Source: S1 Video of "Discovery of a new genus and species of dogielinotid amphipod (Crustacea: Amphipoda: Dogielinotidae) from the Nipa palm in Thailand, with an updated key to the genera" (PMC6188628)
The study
The authors describe Allorchestoides rosea, a small amphipod crustacean collected from Nipa palm in a brackish estuary near Bangkok. Most of the work is drawings of preserved specimens; they also watched animals in the laboratory.

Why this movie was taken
It accompanies the discussion of how the animal lives and feeds in its palm habitat. The caption is only "Amphipod feeding current"; the text cites the video where it discusses grasping and moving among palm fibres. One live animal is seen from the side in a single panel, head and black eye to the left. The red is the animal's natural living colour; no stain or fluorescent marker is mentioned. The long strand is probably palm fibre, but is not labelled. Sex is not stated; described adults were 6.6 mm (male) and 4.7 mm (female). No scale bar, clock or frame interval is given.

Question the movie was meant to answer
What do the body and appendages of a living animal do among the fibres, and do the surrounding water and particles move?

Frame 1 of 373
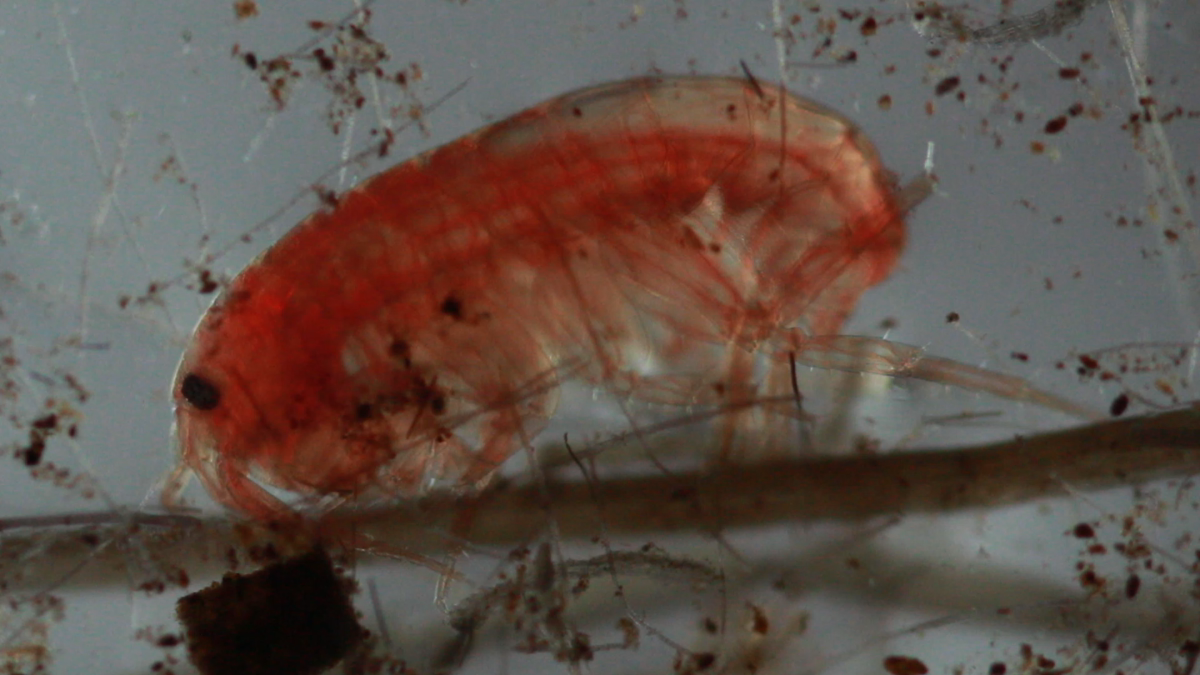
The amphipod lies along the strand, apparently braced against it, with its back arched, its head bent down and its rear body curled under. Its jointed cuticle is clear enough to show natural pigment, probably carotenoid, densest in the head and along the back. Below the eye, the antennae and mouthpart region reach toward the strand. Thin side plates (coxae) shield the leg bases, and slender walking legs project below and behind, one stretched far back beside the strand.

In amphipods generally, the gnathopods behind the mouthparts grasp and handle food, while the walking legs cling. Paired pleopods under the rear body beat rhythmically, pulling water backward through the channel between the coxae. That flow ventilates the gills and can bring particles within reach of the mouthparts, so one current may serve both breathing and feeding.

The movie asks which appendages move while the animal holds on, and whether loose detritus travels with the water. This still shows a clinging posture, with the mouth region close to the strand and particles all around, but it cannot show beating, flow or ingestion. The dark clumps over the front coxae could be adhering detritus or gut contents seen through the cuticle; whether they move with the body should help decide.

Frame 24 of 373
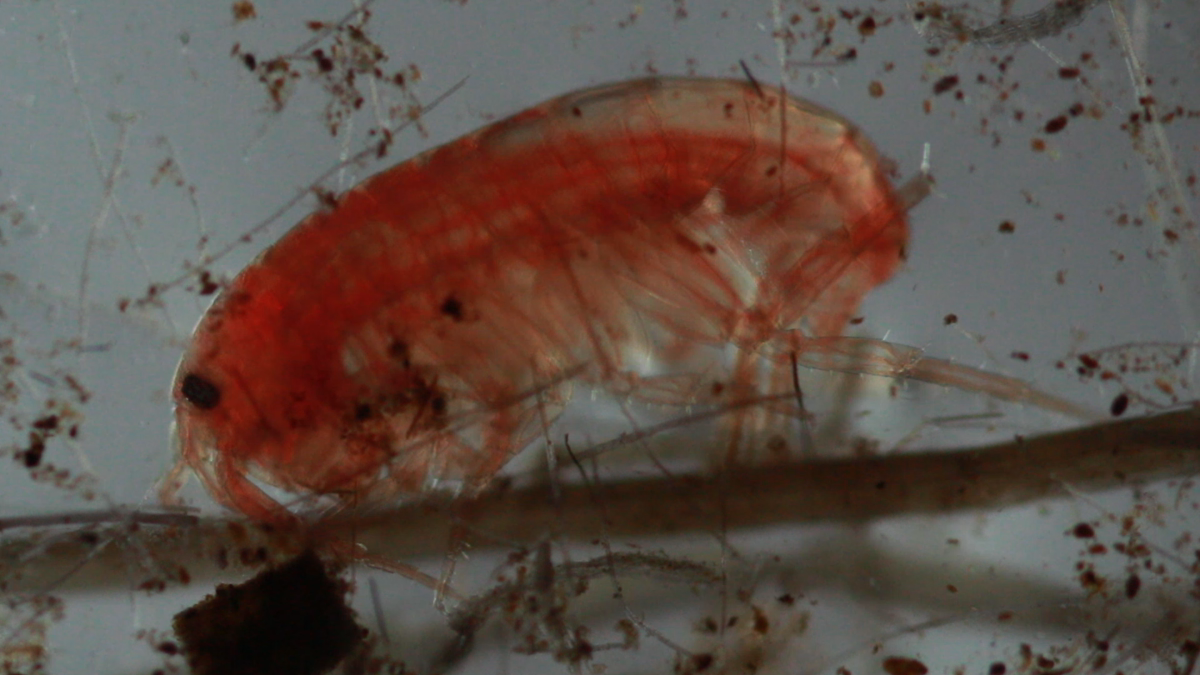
The amphipod drives a jet of water out behind itself while it keeps its grip. The arched body, planted legs and backward-stretched leg hold almost still, so walking or swimming cannot explain the loose specks that stream away from the gap between the hind leg bases and the curled rear body. They fan out: some go backward and toward the dorsal side, others down past the strand beneath and behind the hind legs. Beneath the strand under the mid-body, specks travel the opposite way, toward the head. Detritus caught on most fibres stays put, so this is local flow and not a shift of the whole background.

The likely pump is the pleopods, the beating limbs beneath the rear body. Pale flecks come and go rapidly between the hind leg bases and the rear body, perhaps their setae in motion, but no single stroke can be followed. Forward motion beneath the strand suggests that part of the outflow curls round and returns.

Near the mouth, the dark block of debris tilts slightly, perhaps nudged by the current or an appendage; no feeding is visible. The clumps over the coxae stay fixed, but with the body equally still, that does not yet separate gut contents from adhering detritus.

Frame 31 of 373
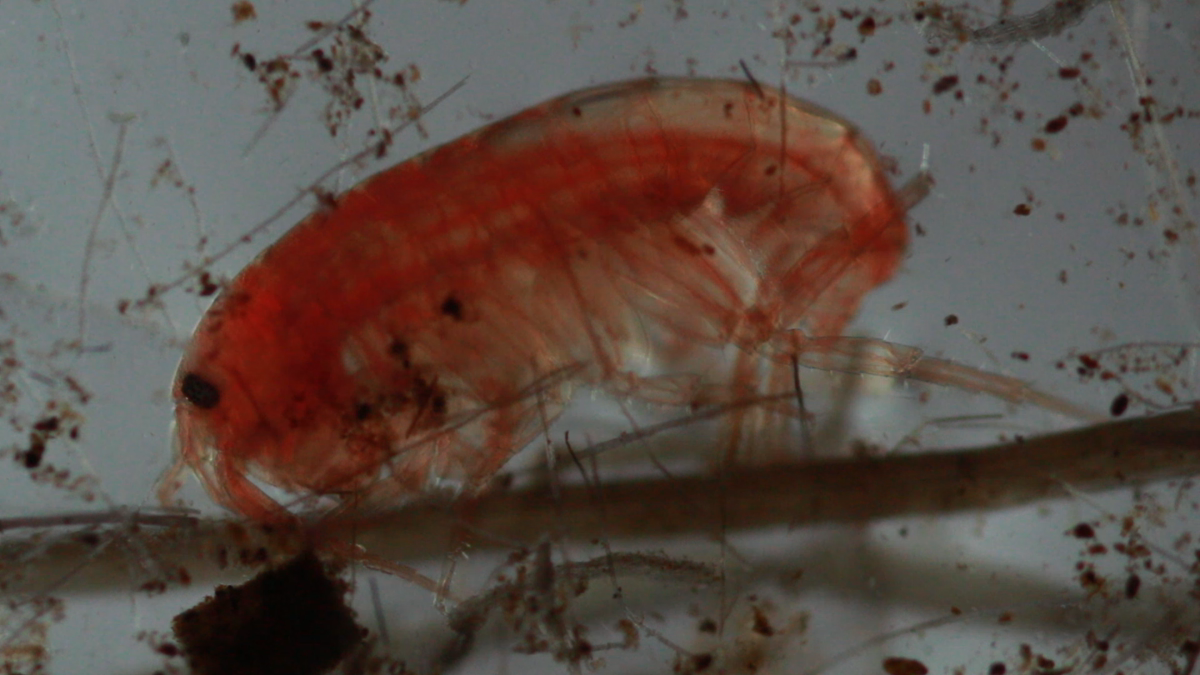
The amphipod keeps its braced grip while the water it expels turns back on itself. Behind the curled rear body, a speck drifts steadily backward and toward the dorsal side, while below the strand, specks under the hind body curve down and then forward, toward the head. Another, beneath the hind leg bases, creeps forward and slightly down toward the strand. Debris held on fibres stays in place, so these opposing paths reflect local flow rather than a shift of the whole scene.

The backward drift fits a wake pushed out by the pleopods, and the forward paths on the belly side fit a return eddy that carries water toward an intake under the body. Pale flecks between the hind leg bases and rear body keep changing, consistent with setose pleopods beating too fast to follow here, but no full stroke is resolved.

No tracked speck reaches the mouthparts, so this interval supports a ventilating current more directly than feeding.

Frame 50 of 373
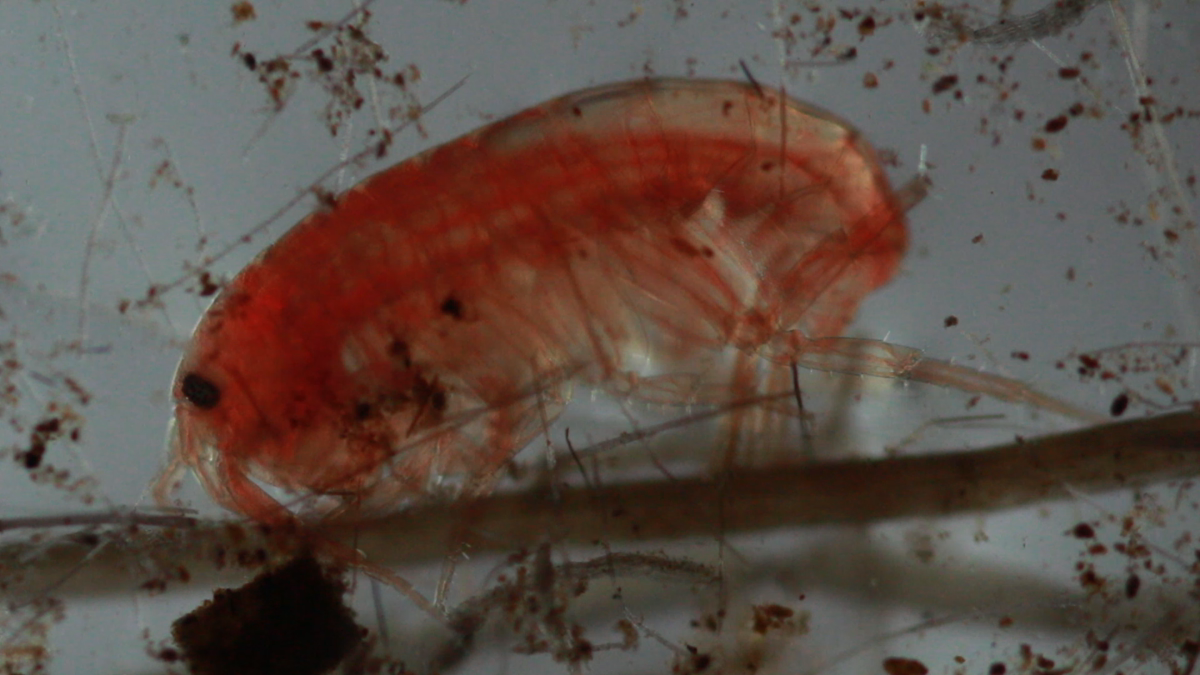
The amphipod keeps its body and legs braced while the water around its rear keeps moving, so the current appears sustained rather than a brief disturbance. The speck behind the curled rear body continues backward and dorsally. Below the strand, beneath the hind legs, a reddish-brown particle moves steadily away from the body, and another farther back follows a similar path. Debris on the nearby fibres holds still.

These paths spread from the rear of the body, as expected if pleopod outflow is divided by the legs and strand. Sinking could explain the downward particles alone, but not the dorsal drift, nor the specks lower down that turn forward beneath the mid-body. The speck beneath the hind leg bases also keeps creeping forward, then is lost from view well short of the mouthparts. Recirculating water could bring detritus back under the body, but neither capture nor feeding is visible.

At the front, the long appendage below the head, probably the second antenna, does move: its thin end below the strand swings about ten degrees more steeply downward, and the dark block beside it tilts at the same time. The antenna may be probing or pushing the block, or the block may be settling and carrying it.

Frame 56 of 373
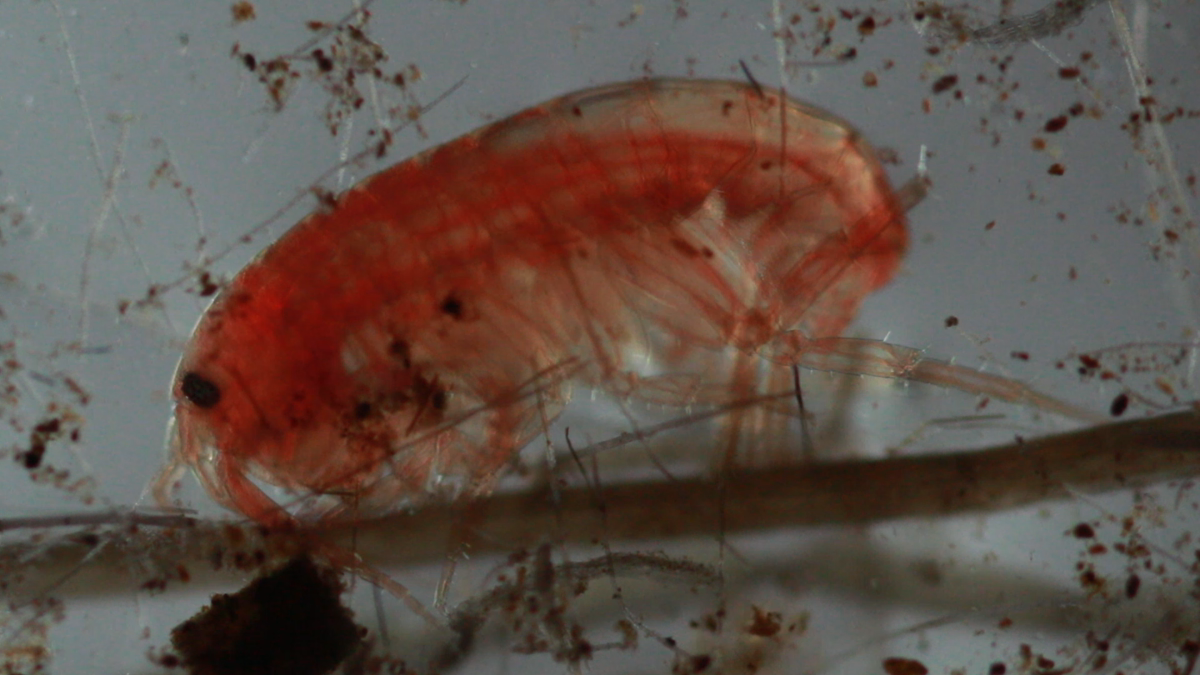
The amphipod keeps pumping water while it clings. Its arched back, planted walking legs and backward-stretched leg stay fixed, yet the speck behind the curled rear body continues backward and dorsally. Another speck only a short distance below it holds its place, so the dorsal drift is not a shift of the whole scene. The still speck is probably stuck to a surface or lies outside the stream.

Between the hind leg bases and rear body, the pale streaks change shape from moment to moment and return to similar forms, while the surrounding leg segments do not move. That localised, repeating change strengthens the case for beating pleopods seen through or between the legs, although stroke rate and direction remain unresolved.

At the front, the antennae and mouthpart region show no clear feeding movement. The dark block below the head tilts slightly again, but current, contact with a limb or settling could each account for that.

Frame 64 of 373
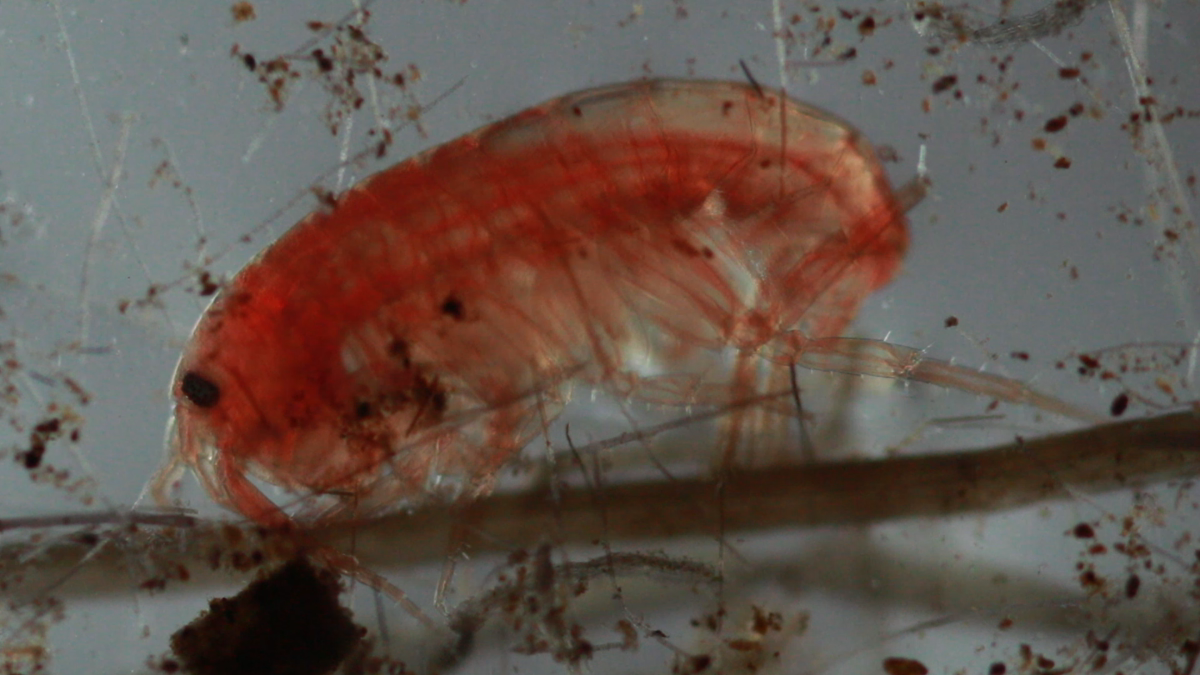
The amphipod's pumping continues while its grip holds, and the moving parts now show at two sites. Between the hind leg bases and rear body, the pale band broadens, is partly covered at its lower end by reddish tissue, then opens again. Farther forward, at the body's lower margin, a bright patch repeatedly splits and re-forms. The leg segments around both sites barely shift, so something inside the ventral channel must be moving.

Pleopods swinging forward under the body and back again could account for both changes; gills stirred by the stroke might add to the forward one. Part of the pale band may be a gap that the limbs uncover, rather than only setae, as I suggested earlier. The flicker in the band is rhythmic, repeating about every 2.2 frames, as a regular limb beat would. That is so close to the sampling limit that the true beat could be faster, so the rhythm is clear but the rate is not.

The tracked speck behind the rear body keeps moving backward and dorsally while its lower neighbour stays put, consistent with sustained outflow. The antennae and mouthpart region show no clear feeding stroke, so ventilation remains the better-supported function.

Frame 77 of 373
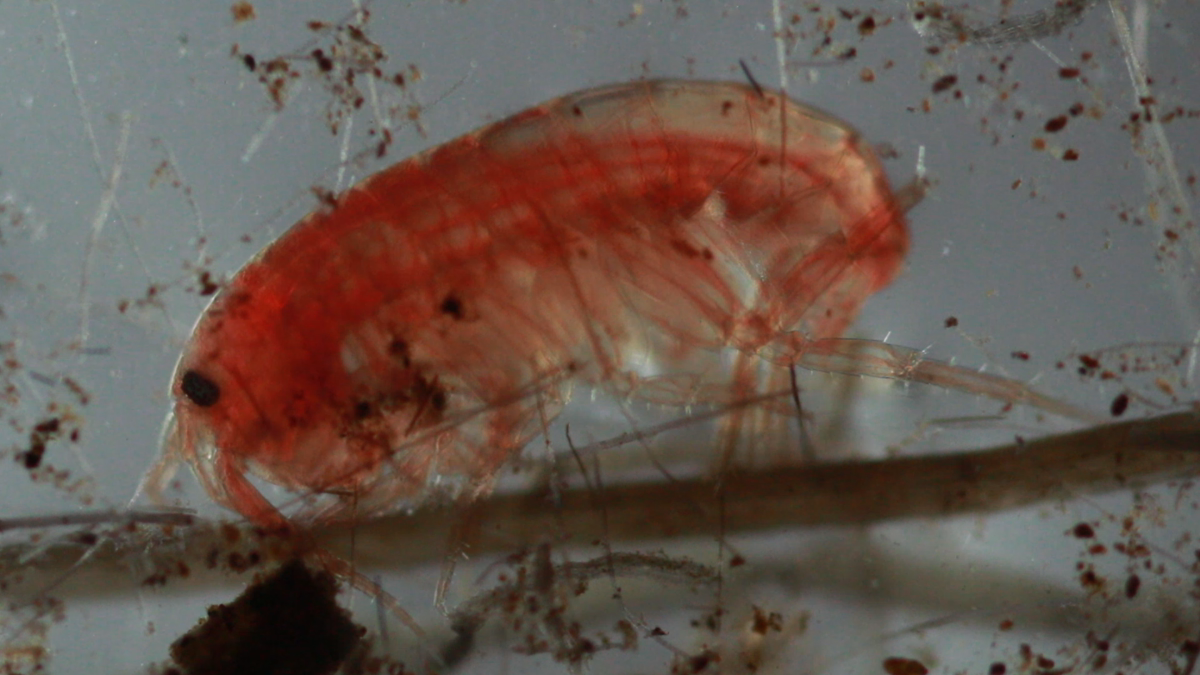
The amphipod now appears to draw water in as well as push it out. A dark speck rises from the open water below the middle of the body, reaches the lower margin among the leg bases within a few samples, then stays there. Upward travel cannot be sinking, so water drawn into the ventral channel by the pleopods is the likely cause. The speck probably lodged on setae or a fine fibre; it stops well behind the mouthparts, and nothing handles it.

Farther back, another particle leaves the area below the hind legs, crosses the strand and emerges beneath it, slowing as it goes. A spreading, weakening outflow would do this better than steady sinking. The speck behind the rear body still drifts backward and dorsally.

The pale band and forward patch keep flickering between firmly planted legs. Together, these paths suggest mid-body intake and rear outflow, which would ventilate the gills and could trap detritus on the underside; feeding remains unseen.

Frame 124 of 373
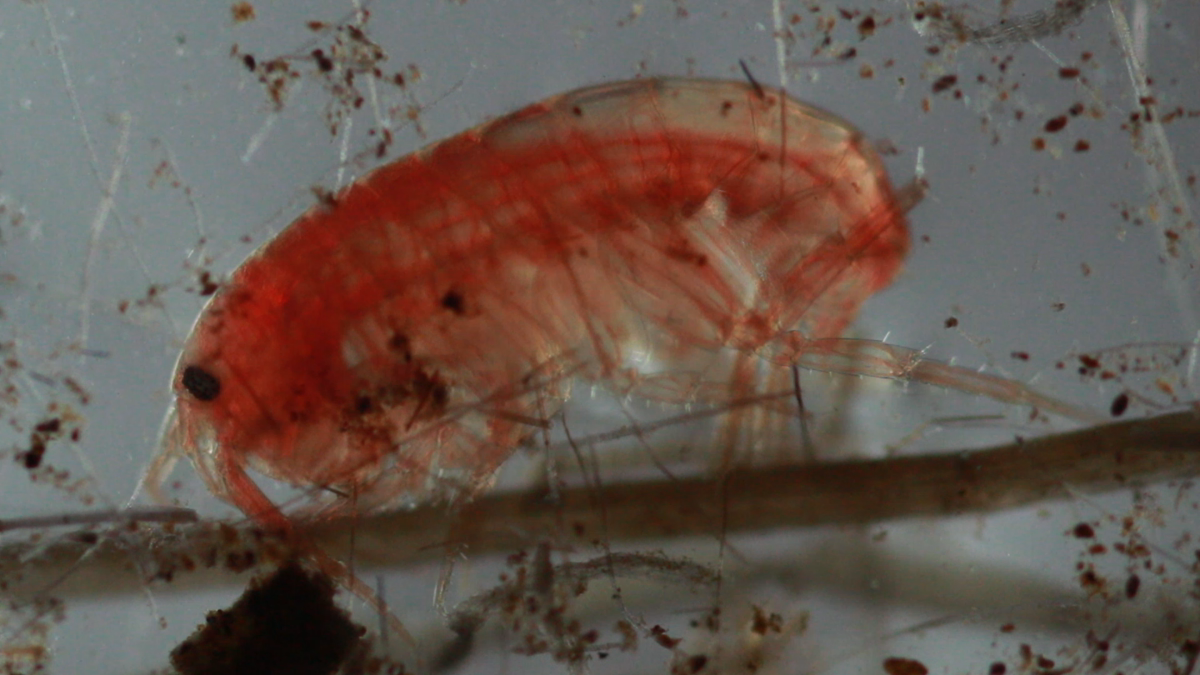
The amphipod keeps drawing loose material toward its underside while it clings, which strengthens the case for a mid-body intake. A slender dark rod, probably a bit of fibre, comes up across the strand below the front walking legs, slants in the gap between strand and body for about twenty frames, then turns within a few frames and lodges nearly level against the leg bases. It can be followed throughout, so it is one piece. Inflow driven by the pleopods would explain both its rise and its turn; a push from a leg is possible, but the nearby legs barely shift.

The speck that lodged at the lower margin stays for most of the interval, then is no longer seen there. It may have been swept into the ventral channel, released or hidden, so the lodging was temporary.

The head now rises slightly from the strand while the rear body stays in place, so the front of the animal is beginning to pivot upward. The clumps over the coxae rise with it, so they lie in the animal or stick to it.

The pale band between the hind leg bases still changes shape, consistent with continued beating. Nothing is seen passed to the mouthparts, so capture for food remains unproven.

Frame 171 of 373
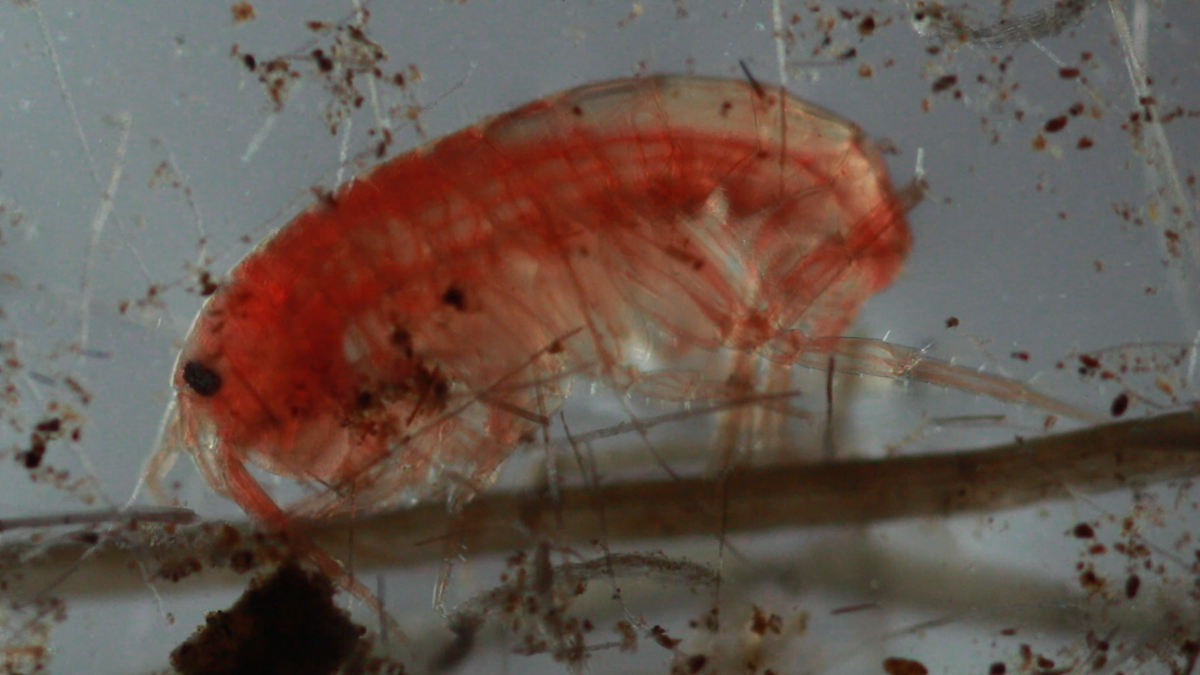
The amphipod's pump keeps carrying material in beneath the mid-body and out below the hind legs, while its legs hold and its head goes on rising slowly. Small brown specks rise from the strand toward the leg bases just behind the front legs; one reaches the lower margin and stays there through the later part of the interval, much as an earlier speck did. It comes to rest against a fine fibre lying across the body margin, so the fibre is probably what catches it, rather than the animal's own setae.

That fine fibre alternates between sharp and faded every frame or two, at about the rhythm of the flicker between the hind legs, so pulsing flow is probably rocking it. The slender rod that was drawn in earlier stays lodged beside it, almost still.

At the rear, a dark rod passes down across the strand and a clump below it sinks away from the body; an upright fibre behind the hind legs is carried backward over its whole length. Outflow fits these best, though sinking may contribute. The pale band still changes shape. No limb carries the retained particles to the mouthparts, so trapping is supported but eating is not.

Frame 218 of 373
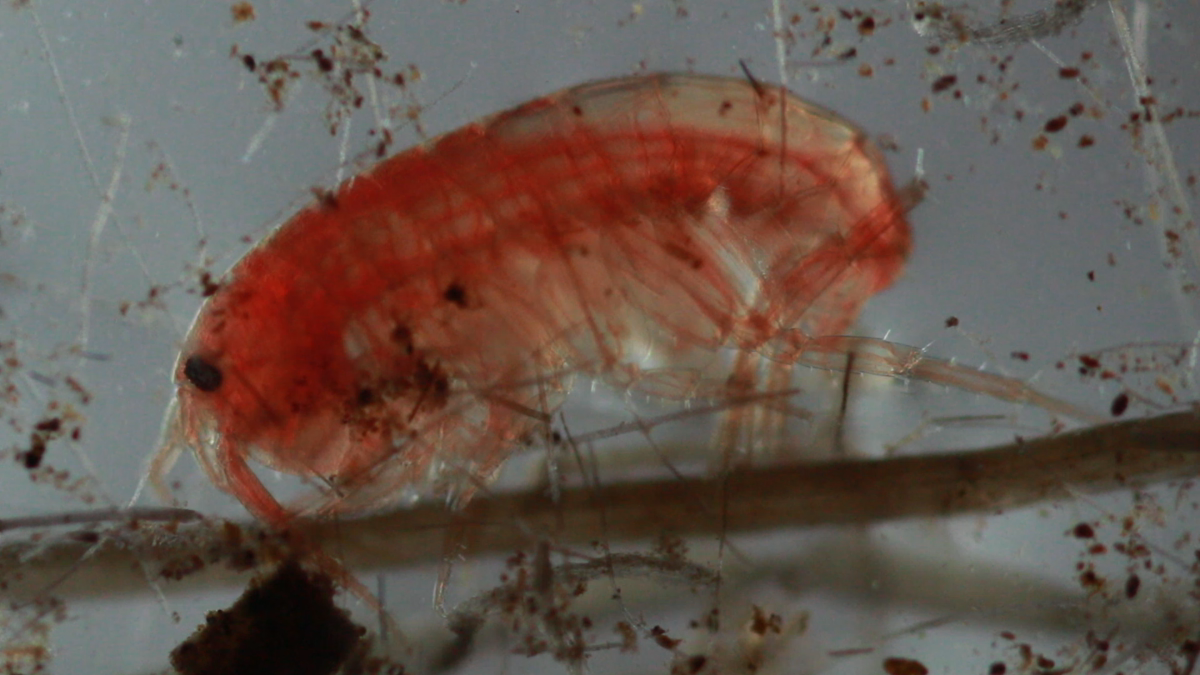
The amphipod's intake holds material only briefly, and the catching is done at least partly by a stray fibre, so the underside looks less like a lasting filter than a place where detritus snags. The brown speck resting on the fine fibre behind the front legs is still there early in the interval. A blurred clump then rises along the same margin and reaches it, and within a couple of frames both are gone. No limb is seen removing them; the inflow probably swept them into the ventral channel. Later a dark speck arrives beside the upright fibre there. The fine fibre keeps fading and returning at nearly the same slant in the rhythm of the pleopod flicker, as expected if one end is caught and each stroke rocks it.

The head continues its slow rise while the rear body and legs hold.

Outflow also continues. A new speck in open water behind the body drifts backward and dorsally while its neighbour near the rear body stays fixed, and the upright fibre behind the hind legs bows and shifts farther backward. The pale band keeps changing among planted legs. With no transfer to the mouthparts, ventilation remains the best-supported function.

